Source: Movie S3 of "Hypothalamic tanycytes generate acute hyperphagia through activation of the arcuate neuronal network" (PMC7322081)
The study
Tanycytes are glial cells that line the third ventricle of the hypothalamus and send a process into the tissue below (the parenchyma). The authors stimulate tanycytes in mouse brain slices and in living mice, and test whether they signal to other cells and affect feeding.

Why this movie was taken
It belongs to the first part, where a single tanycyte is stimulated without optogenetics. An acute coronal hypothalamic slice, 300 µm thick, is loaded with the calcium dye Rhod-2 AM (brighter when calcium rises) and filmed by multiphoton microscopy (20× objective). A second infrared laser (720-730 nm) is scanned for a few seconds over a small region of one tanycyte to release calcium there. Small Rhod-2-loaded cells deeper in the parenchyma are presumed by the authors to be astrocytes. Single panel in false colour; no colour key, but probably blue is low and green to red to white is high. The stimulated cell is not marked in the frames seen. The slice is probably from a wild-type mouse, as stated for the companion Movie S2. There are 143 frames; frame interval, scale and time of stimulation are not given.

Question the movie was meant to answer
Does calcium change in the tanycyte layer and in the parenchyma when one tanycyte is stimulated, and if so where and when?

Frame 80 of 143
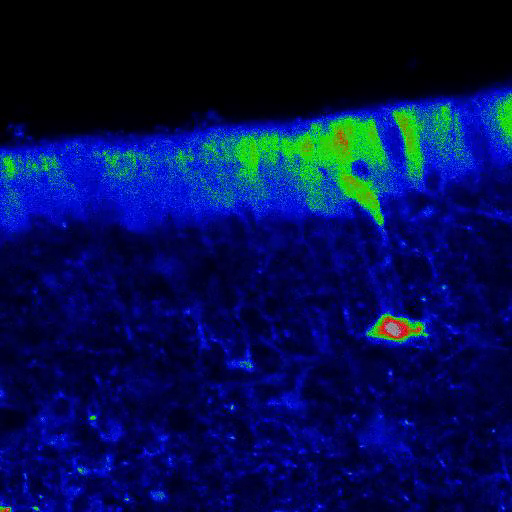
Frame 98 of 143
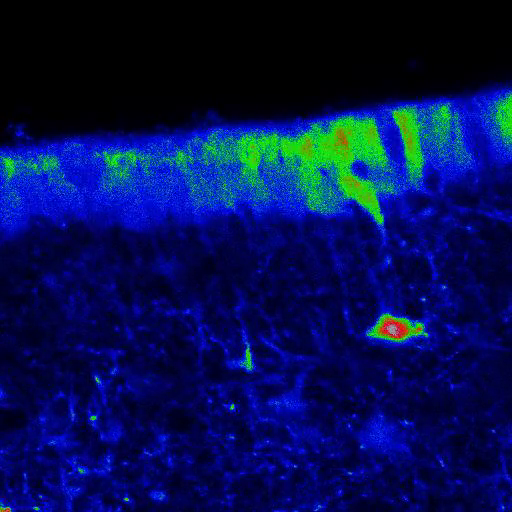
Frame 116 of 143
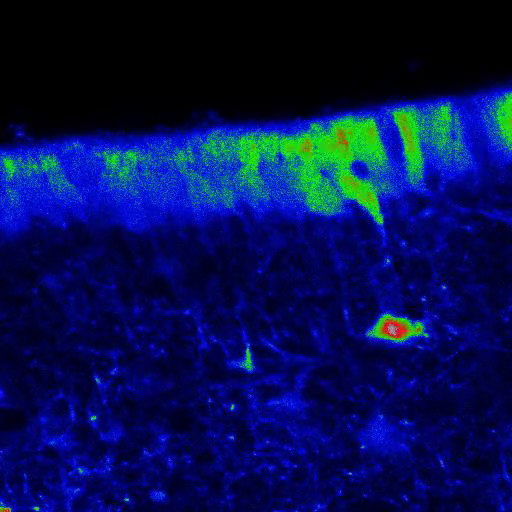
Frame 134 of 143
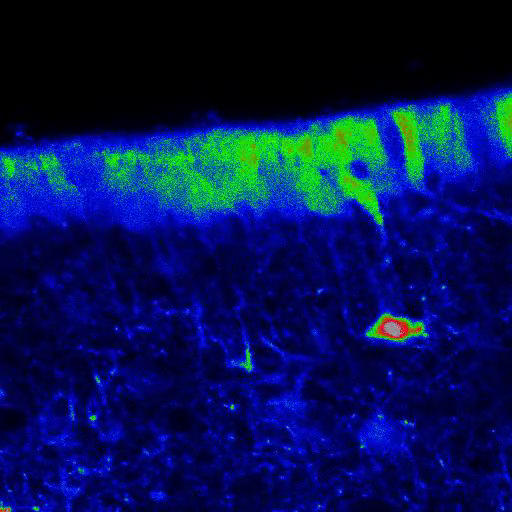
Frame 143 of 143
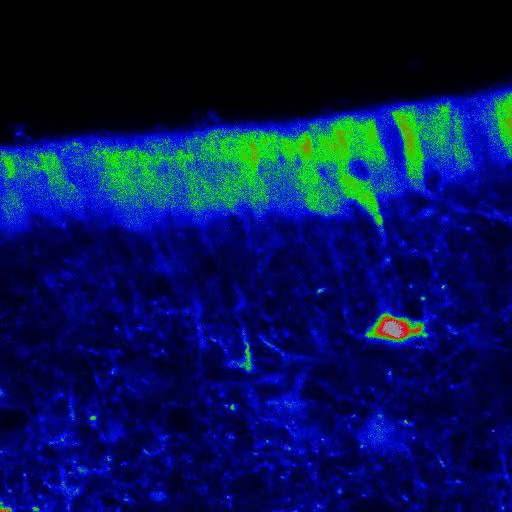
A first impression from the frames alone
Two later calcium waves start in tanycytes away from the target and spare it. Seen: a group of tanycytes on the far-end side brightens at 80-86. A smaller oblique group then fires at 126-127 and spreads both toward the far end and weakly back toward the target. The target keeps a slow decline both times. Inference: after one stimulation the layer may hold new initiation sites that relay calcium on their own, rather than echoing the target. Lingering ATP, refilled stores or parenchymal feedback could prime them. Spontaneous activity is a real alternative, because the quiet baseline lasts only about 30 frames, shorter than the gap between waves.

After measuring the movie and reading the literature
Later calcium waves start away from stimulated cell
After one hypothalamic tanycyte is stimulated with a laser, two later calcium waves start in neighbouring tanycytes away from that cell, an effect the authors already note for one wave in a companion movie and call spontaneous.

The decisive control is missing. No unstimulated slice, drug test or second depth is available, so what causes the later waves cannot be settled here.

The waves themselves are real. In Movie S3 the layer is quiet for 28 frames, then a wave leaves the stimulated tanycyte near x 344 at frame 33 in both directions. Around frame 80 a second group at x 184-304 brightens, earliest at x 248. With the decay fitted out, its rise shrinks steadily toward the target, from 0.26 at x 244 to 0.01 at x 348. Around frame 127 a third group near x 200-216 fires and a front runs to the far end, reaching x 104 at frame 139. Thus 2 of 2 later waves start away from the target and neither raises it clearly. Display compression does not explain this: pixels of equal starting level rise by 0.20-0.27 in the wave 2 area and hardly change in the target. Drift is below 0.4 px. The third wave's return toward the target is poorly supported, because that patch was already ramping.

Movie S2 repeats the behaviour with three later multi-cell events; S1 has none. The paper already reports one: the SI Fig. S1 legend says a secondary wave 'spontaneously initiated' and spread along the layer. Movie S3's waves are not described.

Three parts of the first reader's inference need narrowing. First, independent initiation holds within the imaged plane only. Wave 2 rises almost together over about 65 px, so arrival from another depth is possible, and the authors say waves travel anteroposteriorly. Second, priming is untested. The three movies give five later events in about 460 frames and none in about 80 earlier frames; at that rate zero would happen about 40% of the time. Movie S2 also has single tanycytes firing before the target. Third, a refractory target is tested by only one event of five, in S2; the others stop short. There the bright core does not respond while equally bright cells do, yet dim edge pixels rise. The S2 wave is ordered to the right but not to the left of its origin.

Parenchymal feedback is weak: some S2 cells lead the wave by a few frames, depending on baseline, and S3 shows no matching sequence.

Tanycyte waves carried by ATP and P2Y1 and Cx43 coupling make such events unsurprising. Verdict: a confirmed observation, already noted by the authors in a companion movie, with an open cause.

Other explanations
1. Purely spontaneous activity. For: pre-stimulus events in S2; isolated later events at scattered sites in S2 and S3; the authors' own word; baseline too short to exclude it. Against: both S2 and S3 have their first large later wave about 47 frames after the target's response, but that is two values at unknown frame intervals. Likelihood about 0.5.

2. A wave arriving from another depth or from outside the field. For: x 232-296 rise almost together in wave 2, and the right edge brightens before wave 3; the paper says waves also travel anteroposteriorly; in S2 x 56-200 rise almost together at 97-102. Against: wave 3 has a clear in-plane front. Likelihood about 0.3; it can hold together with the other readings.

3. Parenchymal feedback. For: in S2, 3 of 4 cells measured (A, B, C) begin to rise at 73-77, before the tanycyte wave at 80-82; the result for D depends on the baseline chosen (60 or 82), as do A, B and C in part (A 77 or 74, B 74 or 80, C 73 both). Against: S3 shows no such cell beneath the origin; the cell at x 245 rises firmly only after wave 2. Likelihood about 0.1.

4. Echo of a front from the target: none seen. About 0.05.

5. Focus, drift, brightness or compression artefact: excluded. Below 0.02.

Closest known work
Nearest, opened: PMC7322081 (the source), SI Fig. S1 / Movie S2. Same: a later wave starting away from the stimulated tanycyte and spreading. Left as new: two such waves in S3, two further events in S2, and one event that passes a target without re-exciting its bright core. Small additions.

Others:
- PMC5363357 (passages opened): tanycyte waves carried by ATP and P2Y1, outlasting the tastant. Differs: puffed stimulus, no separate late origin in the passages read.
- PMC5681271 (passages opened): amino-acid-evoked waves and ATP release. Differs: no late waves in the passages read.
- PMC6275304 (passages opened): tanycytes coupled by Cx43; cites spontaneous P2Y1-dependent waves in radial glia (Weissman 2004, not opened).
- PMC8706707 (abstract only): spontaneous activity and coupled waves in zebrafish cerebellar radial glia.
- PMC5640625 (abstract only): astrocyte waves by gap junction nearby and ATP further away, in culture.

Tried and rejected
- Front from the target before waves 2 and 3: none at 16 px or 8 px.
- Display compression as the cause of sparing: rejected in S3 by matched-level pixels; holds for the bright core only in S2.
- Brightness step, drift or splice: none.
- Parenchymal trigger in S3: none convincing.
- My earlier statement that the S2 wave simply runs along the layer past the target is narrowed. To the right it is an ordered front (x 396 at 81 to x 508 at 93). To the left the order is broken: x 244-260 at 90-95, x 268-300 at 96-100, x 212 at 94, then x 56-200 nearly together at 97-102.
- Equal 47-frame delays: two values, given little weight.
- Speeds in µm/s for S3: no scale or frame interval.

